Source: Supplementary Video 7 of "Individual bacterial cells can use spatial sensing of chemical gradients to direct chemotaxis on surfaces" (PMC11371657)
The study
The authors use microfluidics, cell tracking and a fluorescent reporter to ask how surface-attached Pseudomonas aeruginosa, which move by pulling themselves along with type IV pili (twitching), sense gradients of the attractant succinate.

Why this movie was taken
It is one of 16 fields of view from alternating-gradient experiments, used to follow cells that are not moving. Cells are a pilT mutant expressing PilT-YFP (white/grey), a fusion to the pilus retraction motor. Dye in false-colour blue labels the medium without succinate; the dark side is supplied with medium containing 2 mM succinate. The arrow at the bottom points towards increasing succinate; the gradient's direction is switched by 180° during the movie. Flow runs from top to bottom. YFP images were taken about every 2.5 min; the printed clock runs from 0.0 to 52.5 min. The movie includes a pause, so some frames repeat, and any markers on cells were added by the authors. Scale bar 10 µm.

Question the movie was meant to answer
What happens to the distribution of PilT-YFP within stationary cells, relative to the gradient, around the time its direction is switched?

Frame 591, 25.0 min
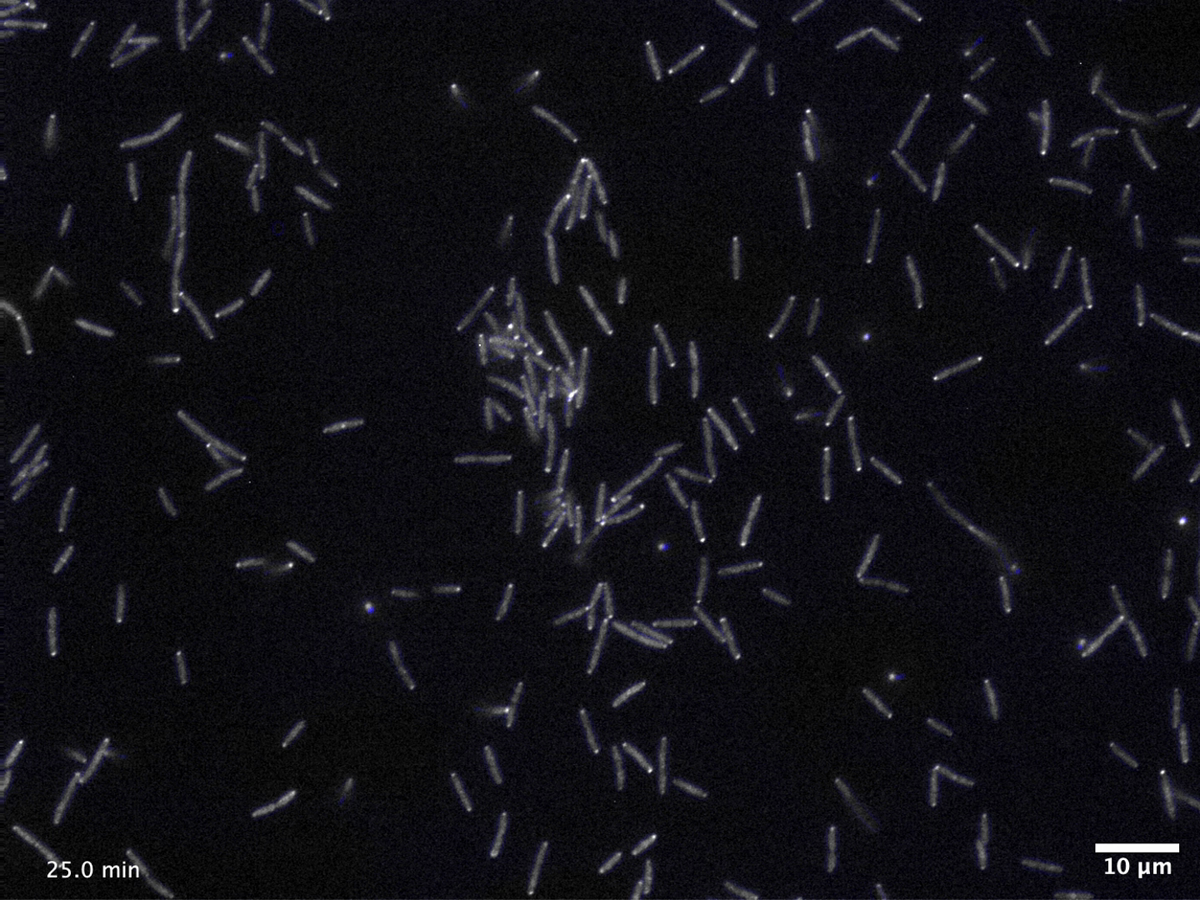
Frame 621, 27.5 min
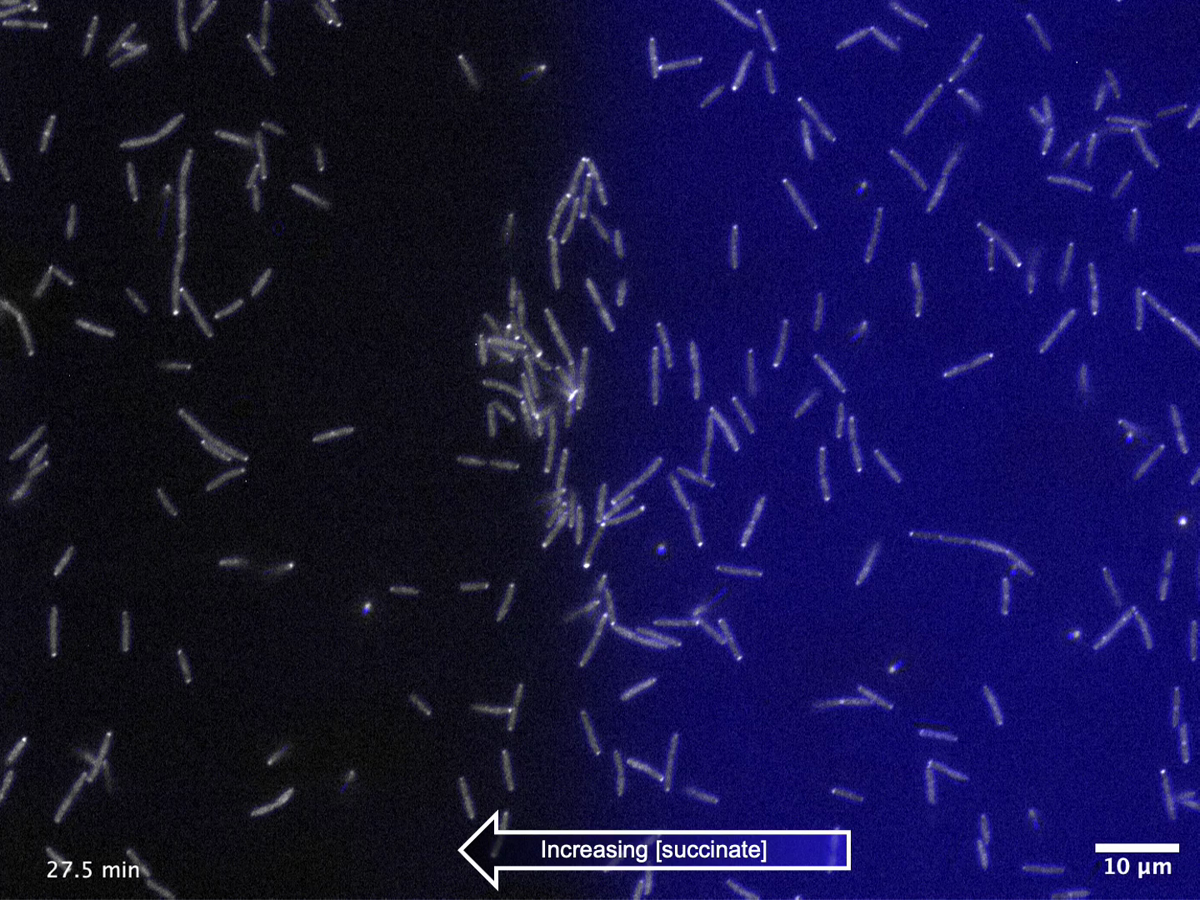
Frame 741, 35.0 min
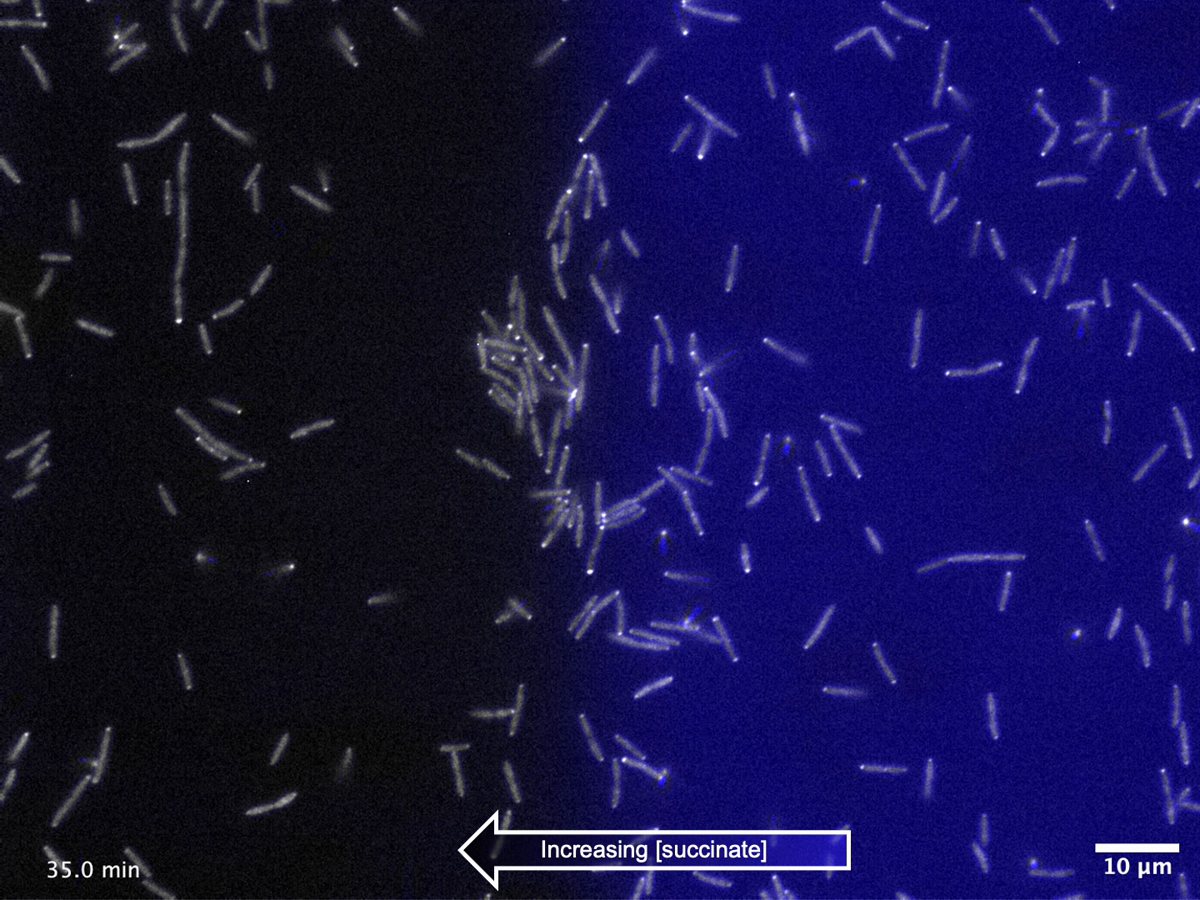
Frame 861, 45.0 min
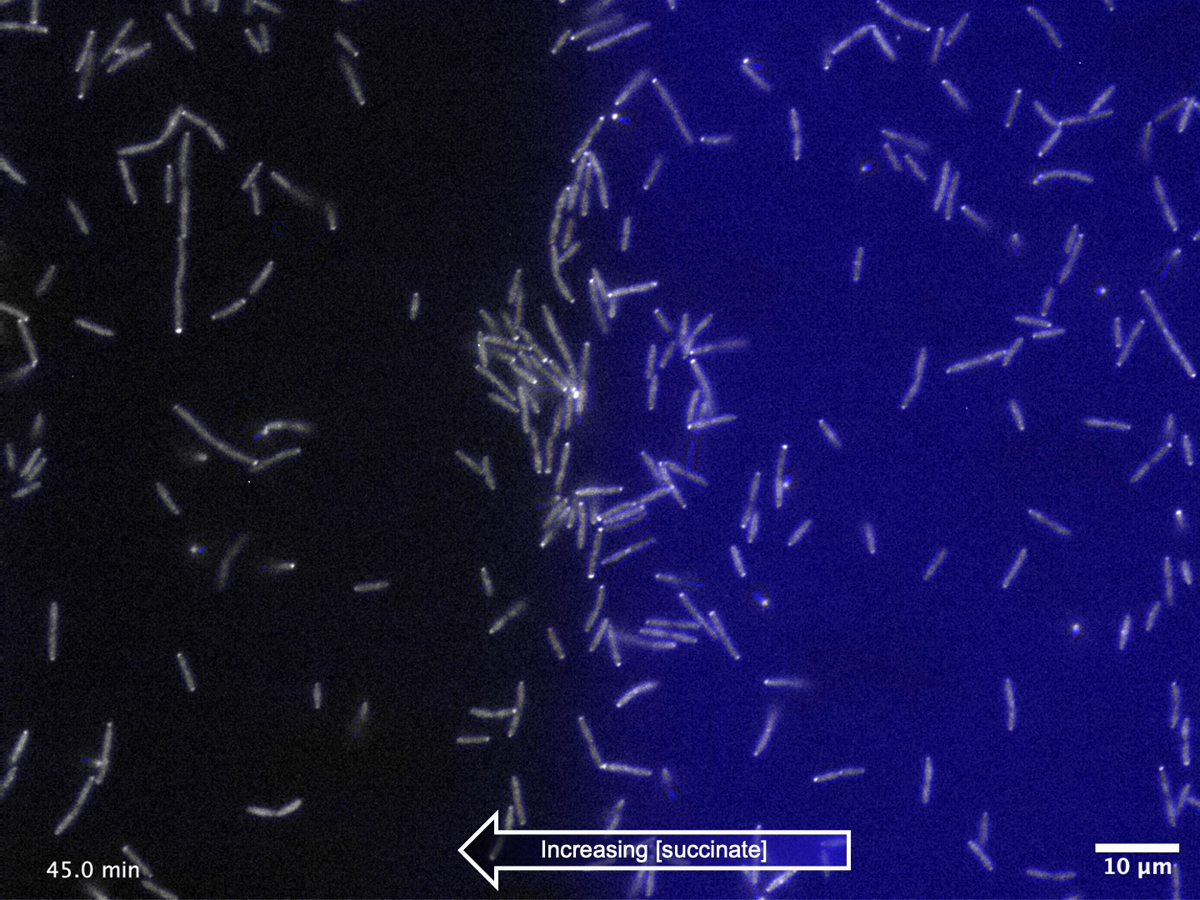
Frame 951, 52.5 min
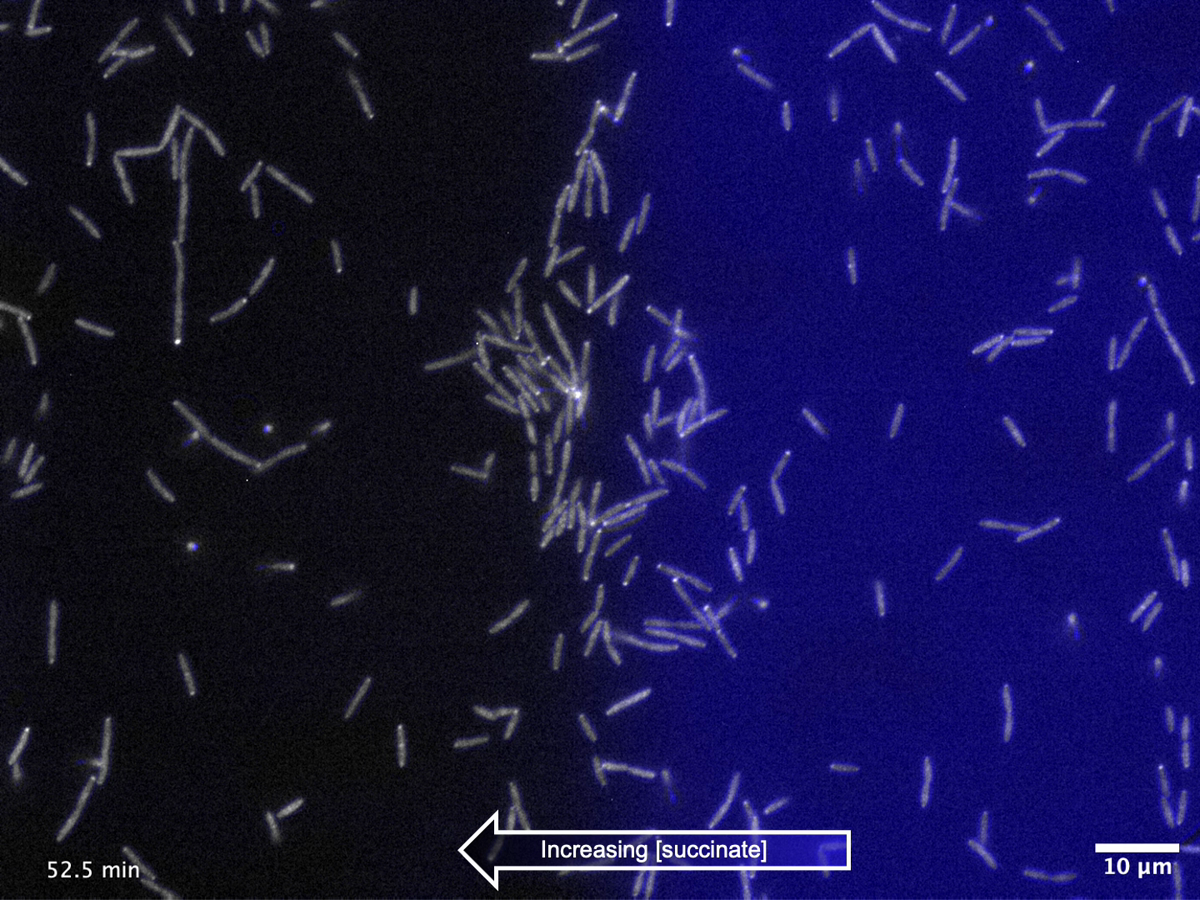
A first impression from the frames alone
PilT-YFP moves to the newly up-gradient pole before the cell has travelled. Frames: the dye shows the gradient reversed by 27.5 min. Cell 3, with near-equal poles until 30.0 min, is about 2.7 times brighter at its new up-gradient pole by 32.5 min. Cell 4 inverts from about 1.7-fold toward the old side to about twofold toward the new. Cell 6 reaches equal poles by 35.0 min. Near the interface, clearly brighter poles face the new up-gradient side in 14 scorings against 3 from 30.0 to 35.0 min. Inference: a cell holding its place gets its directional information from a difference along its own body, because it has not moved through the gradient to compare concentrations over time. That would be unusual for a bacterium only a few micrometres long. The switch also changed concentration over time, so this movie alone does not prove spatial sensing.

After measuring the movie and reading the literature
Resting bacteria re-aim their motor toward food
When the direction of a food gradient is reversed, some surface-attached bacteria that have hardly moved along it shift a pilus-motor protein to the end of the cell now facing more food; this is the main published result of the source paper.

Twitching Pseudomonas aeruginosa pulls itself along with pili, and the retraction motor PilT tends to mark the leading end. The first reader proposed that after the succinate gradient was reversed, PilT-YFP moved to the newly favoured pole before the cell had travelled, as if the cell read the gradient along its own body.

The decisive control, uniform succinate steps given to stationary PilT-YFP cells, is not among the movies and was not run. What can be seen is this. The dye shows the reversal complete by 27.5 min. All 3 cells named by the reader change as described, but only cell 4 does so with no appreciable movement: its ratio, new up-gradient pole over old, goes from 0.6-0.7 to 1.8 at 32.5 min, within 0.5 µm of its starting place. Cell 3 goes from 1.2 to 2.7 while moving 0.66 µm along the gradient. Cell 6 reaches equal poles while sliding across the gradient. A fourth tagged cell, cell 5, did not follow by my measure.

In an automatic count near the interface, 18 tracks favour the new up-gradient pole and 3 the old at 30-35 min; far cells are 11 v 11. These counts mix moving and stationary cells. Stationary cells followed over the whole main field show no net shift (6 v 4 of 18). In the other five movies the post-switch bias is clear in two, weak in two and flat in one, and absent in the first scored frames (33 v 35). Pooled stationary cells near the interface show 4 large shifts toward the new up-gradient pole and 0 away, of 45 (post hoc p=0.012); far cells show 4 v 3 of 80. Video 12, with dye on the succinate side, has the same sign, which argues against dye bleed.

So my own measurements support the direction of the effect in this movie but do not by themselves prove spatial sensing. The paper carries that weight: 146 correct v 23 incorrect relocalisations in stationary cells of assigned initial polarity, correct bias after both rises (39 v 12) and falls (100 v 10) in succinate, and no change in the reversal rate of moving cells under temporal ramps. Its Methods define 'stationary' along the gradient and admit that movement sometimes comes first. The molecular comparator remains untested here.

This is the paper's headline result. The green markers on cells 3, 4 and 6 are the authors' own labels for published events. Searches returned the source paper as the nearest match. The finding is real and well read, and adds nothing to what is printed.

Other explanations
1. Temporal sensing of the switch alone: a rise or fall by itself carries no left/right information, and the paper finds correct bias after both (39 v 12, 100 v 10). About 4% as a full account; the size or sign of the step does change how many cells respond.
2. Sub-micron movements sampled over time: not excluded by this movie at 2.5-min sampling (cell 3 moved 0.66 µm along the gradient as it polarised). Cell 4 (1 cell) and the paper's movement limits speak against it. About 6%.
3. The bias is only the leading pole of cells already moving: probably explains much of my population counts, since the fusion marks the leading pole in about 84% of unipolar motile cells. It does not explain cell 4. My data on isolated stationary cells (4 v 0 of 45) are too few to settle it.
4. Dye bleed or display scaling: Video 12, with dye on the succinate side, has the same sign (40 v 11); Video 15, also with dye on that side, is 14 v 7 before and 27 v 29 after, so it neither supports nor reverses it. Far cells show no bias. Below 2%.
5. Flow: runs perpendicular to the gradient; rejected.
6. Neighbour contact: cells 3, 5 and 6 touch others; not tested, may contribute.

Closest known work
PMC11371657 (opened; source paper): same finding, same movie, same cells, same interpretation; nothing is left as new. PMC10519157 (opened, but the passages returned were only references; otherwise title and abstract): P. aeruginosa polarises its pili through the Chp system in response to mechanical contact; same machinery, different stimulus. Titles and abstracts only, not opened: PMC4758948 (Synechocystis senses light direction across one cell and moves with type IV pili; light, not chemicals), PMC9734745 (twitching toward antibiotics; no stationary-cell polarity test in the abstract), PMC5854446 (model of spatial v temporal sensing and cell size).

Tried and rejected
Automatic following of stationary cells in the main movie has almost no power near the interface (1-2 cells), so its null does not count there; its whole-field nulls and the contrary late comparison (0 v 4 of 9) are reported above. A fast post-switch bias did not generalise: 33 v 35 in the other five movies. Some far-zone counts were uneven without pattern (Video 12 early 5 v 15; main post-switch 18 v 28; Video 3 post-switch 24 v 17). A first multi-movie run returned no output and was rebuilt. Drift, duplicate frames and saturation were checked: a few red pixels saturate (about 125-165 per dyed frame, overlays included), while the measured poles of cells 3-6 peak below 200 after smoothing and background subtraction.

